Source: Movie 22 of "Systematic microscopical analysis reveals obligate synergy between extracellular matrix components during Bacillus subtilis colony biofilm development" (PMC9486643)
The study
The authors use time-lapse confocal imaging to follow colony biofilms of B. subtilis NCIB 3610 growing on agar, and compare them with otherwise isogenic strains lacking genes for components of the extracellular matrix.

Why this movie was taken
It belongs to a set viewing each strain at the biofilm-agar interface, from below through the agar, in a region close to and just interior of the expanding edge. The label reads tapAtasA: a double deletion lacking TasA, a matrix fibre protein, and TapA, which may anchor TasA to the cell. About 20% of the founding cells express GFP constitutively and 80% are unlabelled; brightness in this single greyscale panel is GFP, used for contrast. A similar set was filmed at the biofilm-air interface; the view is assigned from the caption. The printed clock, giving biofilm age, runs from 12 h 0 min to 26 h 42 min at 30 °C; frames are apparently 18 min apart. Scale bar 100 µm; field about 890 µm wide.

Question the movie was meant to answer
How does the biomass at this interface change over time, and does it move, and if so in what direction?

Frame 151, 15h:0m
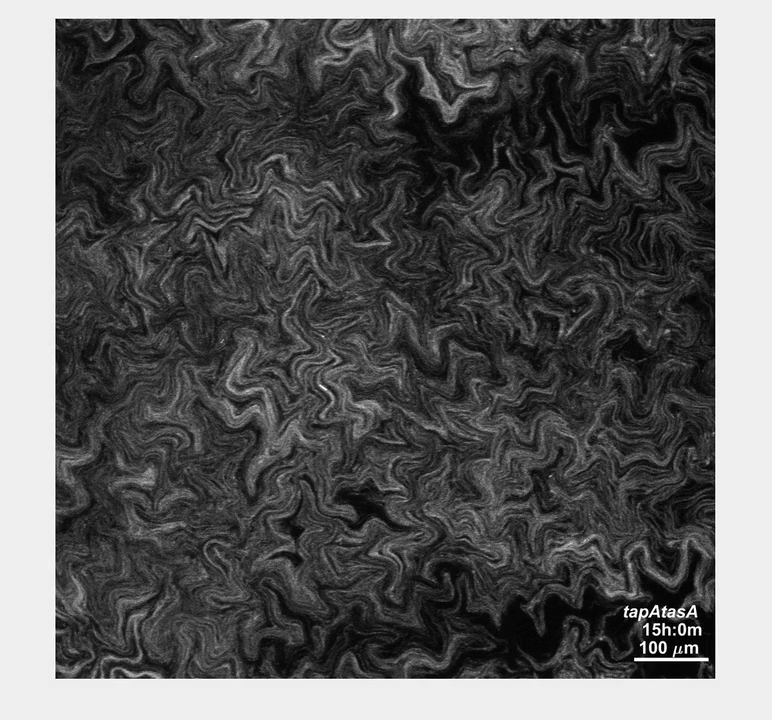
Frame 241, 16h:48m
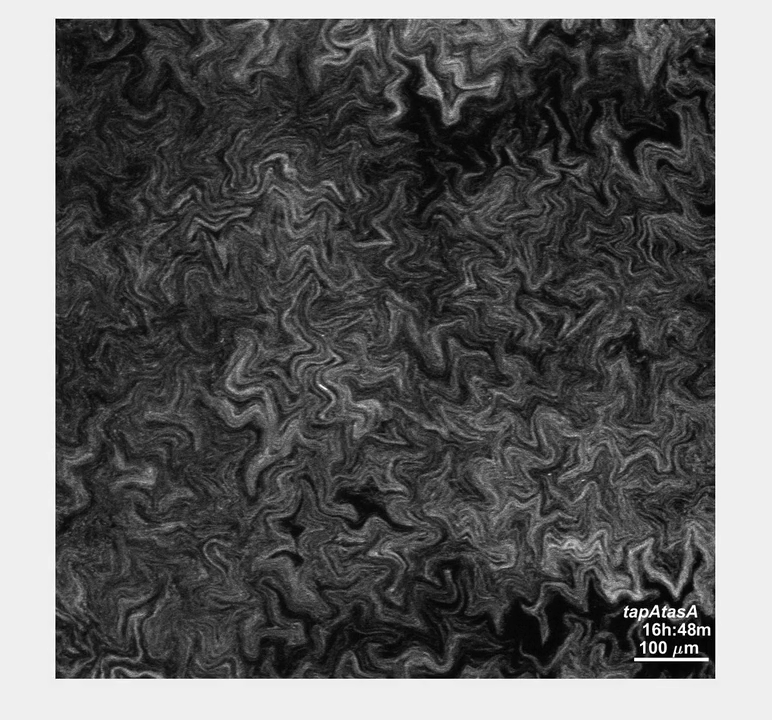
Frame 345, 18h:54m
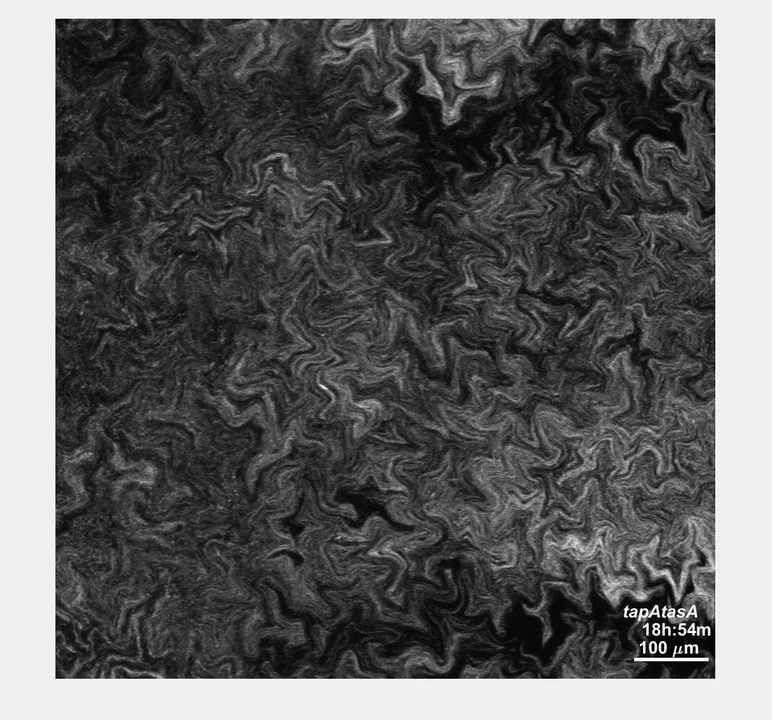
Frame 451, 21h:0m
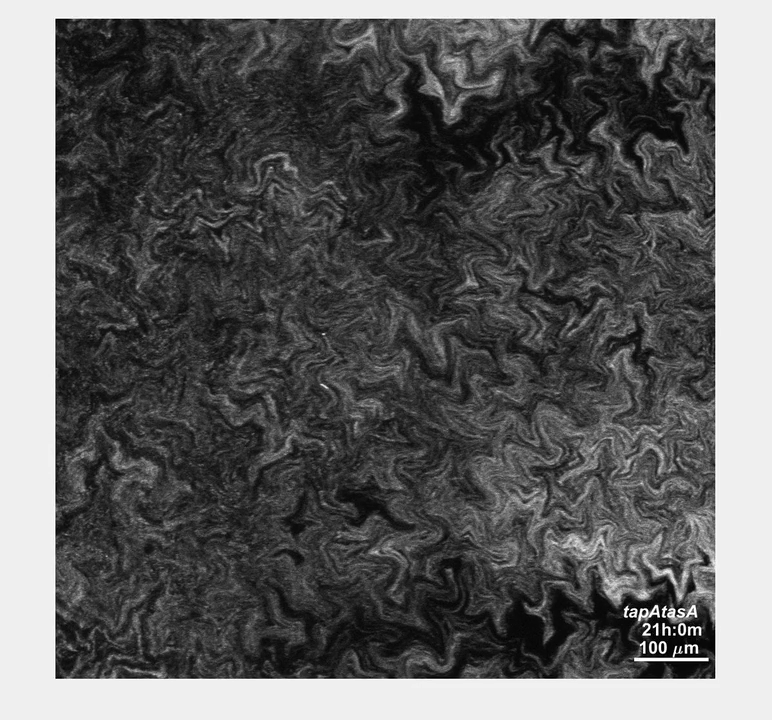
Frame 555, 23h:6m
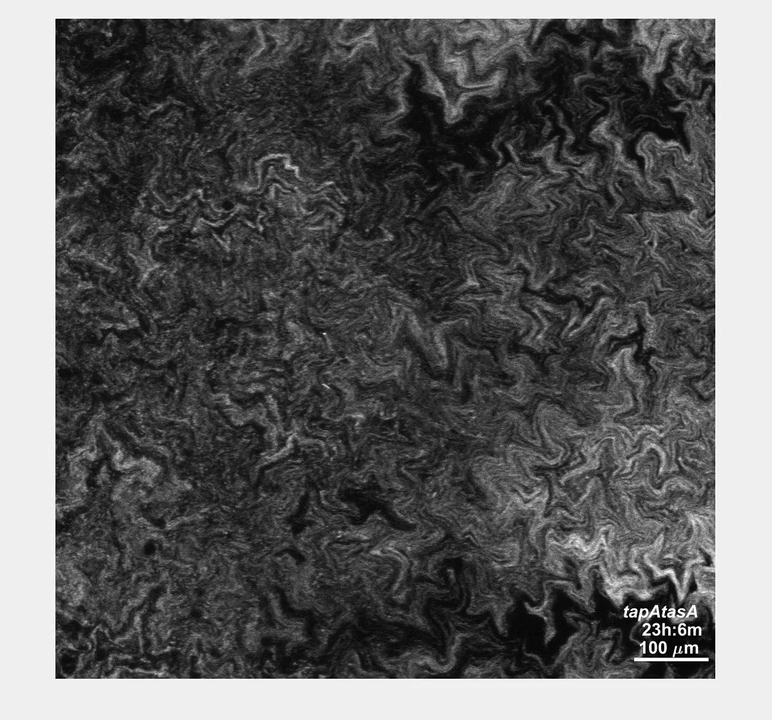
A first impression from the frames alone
A GFP peak and dimming front sweeps outward through biomass that is not moving, and the signal recovers behind it. Seen: labelled strands brighten, peak and then dim in sequence. The interior peaks near 14 h, the middle fades at about 19-21 h, and the edgeward side peaks near 24 h, about 60 µm per hour by the earlier notes. The deepest biomass later brightens again, so the final frames show bright interior and edgeward zones with a dim trough between them. The folds hardly move after about 19 h, so cells are not carrying the pattern. Known: GFP needs oxygen to mature and is sensitive to acid, and non-dividing cells stop diluting it. Inference: a physiological or optical front (oxygen, pH, starvation, sporulation, opacity of the layer) crosses the base. Uniform bleaching or permanent cell loss alone does not predict recovery.

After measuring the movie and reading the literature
A dimming band creeps outward through stationary biofilm
In one film of a biofilm lacking two matrix proteins, and in one of two related mutants, the glow of labelled bacteria peaks and then dims by about a tenth in a band moving outward while the large folds stay in place, and further inside the glow partly returns as a clumpier pattern.

The cause could not be tested: no raw stacks, oxygen or growth sensors, second reporter, or spore and death markers were available, and wild type was not opened. The pattern itself is real in this movie. At the colony base, 21 of 24 columns brighten, peak and dim in order from interior to edge, from 13.8 h at 128 µm to 24 h at 859 µm, at 64 µm/h (r=0.99, bootstrap 62-69). It holds in all thirds of the field and in medians. The effect is modest: a median 12% dip. Recovery is seen in only 14 of 24 columns, in the inner 55%, with a median of 8%.

Biomass does not carry the pattern; its net shift after 16.2 h is 6-10 µm. But it is remodelled: large domains persist while fine strands become granular and dark round spots appear. At 149-298 µm, formerly bright pixels stay dim while dark ones brighten; the innermost bright pixels regain only part of their loss. Zone brightness recovers more than original strands do.

Of five other movies, tasA repeats the front clearly (75 µm/h, 33% recovery), though its top third is slower. sipW dips by only 2% and epsH shows no peak in mean signal, so two usable strains speak against generality. Two movies flicker too much to use. That flicker appears as simultaneous stripes in the same kymograph, so a global gain or focus change would have been visible. Bleaching alone fails because the edgeward side brightens while the interior dims, and the interior later recovers.

My preferred reading, about 40%, is a local-age front in which falling oxygen or nutrients reduce new mature GFP before later remodelling. Almost as likely, 35%, is a structural or optical effect: frames are maximum projections of z-stacks. Sporulation or lysis with regrowth is about 15%. I found no dependable scaling with edge speed.

In the text passages, Figs 3, 6 and 7 and the supplement text examined, the source paper does not report it; Figs 1, 2, 4 and 5 were unopened. The nearest paper is a preprint where a constitutive reporter disappears from colony interiors behind a sporulation wave (PMC12919038). Death then recovery is known in submerged biofilm (PMC10661151), and oxygen-limited GFP in E. coli (PMC6037777). What remains is partial base re-brightening with chain breakdown, in two strains with one movie each. Depth-resolved kymographs from the deposited stacks (S-BIAD474) would decide between physiology and optics.

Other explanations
1. Layer structure or optics in a maximum-intensity projection (about 35%). Frames are z-stack maximum projections, so chain alignment, packing and depth affect brightness. For: chain texture breaks down and granular structure appears. Against: medians and upper percentiles dip too; edgeward coherence falls while that zone is still brightening, so texture loss alone does not set the dimming. Decisive raw stacks not available here. 
2. Sporulation or lysis with regrowth (about 15%). For: a published sporulation wave removes a constitutive reporter from colony interiors (PMC12919038), and death followed by live-cell recovery occurs in submerged biofilm (PMC10661151). Against: no spores or dead cells can be identified here; the preprint states that the commonly used strain has inhibited sporulation, so timing may be too early. 
3. Bleaching alone (<3%): the edgeward side brightens until about 24 h and the interior recovers under the same scan. Bleaching unmasked by growth arrest could add to the dip. The planned dose comparison could not be used because mmc19 flickers. 
4. Focus or illumination drift (about 5%): global changes give simultaneous stripes, which the same kymograph shows in mmc19 and mmc31 but not here. A slow tilt is not excluded. 
5. Transport of bright biomass (<2%): net shift 6-10 µm.

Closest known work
Nearest: PMC12919038 (opened, passages). B. subtilis colony biofilms with constitutive Pveg-mScarlet; after about 15 h the interior loses reporter and a bright front narrows at the edge, and the sporulation peak follows the past path of the leading edge. Same: outward loss of a constitutive reporter. Different: reporter and strains, summed z-signal, lasting interior loss, no re-brightening in the passages read. 
PMC10661151 (opened, passages): submerged B. subtilis biofilm, cell death at about 15-24 h followed by live-cell and metabolic recovery; not a lateral colony front. 
PMC6037777 (opened, passages): oxygen shortage limits or dilutes constitutive GFP in E. coli flow biofilm. 
PMC5674941 (opened, passages): core GFP of colonies on LBGM falls >30% by day 4; no moving front. 
PMC7023499 (opened, passages): restates the faster central GFP decline. 
PMC7823598 (title and opening only): topography of the biofilm-agar interface. 
Left as new: a shallow dimming front at the base of two TasA-lacking strains followed by partial re-brightening with loss of chain texture.

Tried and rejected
Rejected: global gain or illumination change; saturation; drift; a few bright clones as the cause (thirds and bootstrap); recovery of the same strands at 149-298 µm. Withdrawn: a fixed 0.6 ratio to edge speed, and any claim that lack of TasA strengthens the front. Measurements against: tasA's top third gives 53-56 µm/h (n=6 columns) against 75-80 elsewhere; the coherence front is loose (93 µm/h, r=0.81) and edgeward coherence drops before dimming; epsH and sipW lack a clear peak in the mean. Limits: frame detection found 58 time points in epsH and 51 in sipW where 50 were expected; epsH was cut to the first 50 in a check, so its times and speeds are unreliable and sipW's are up to 0.3 h off. Air-view and dose tests failed because mmc31 (labelled epsH) and mmc19 flicker.

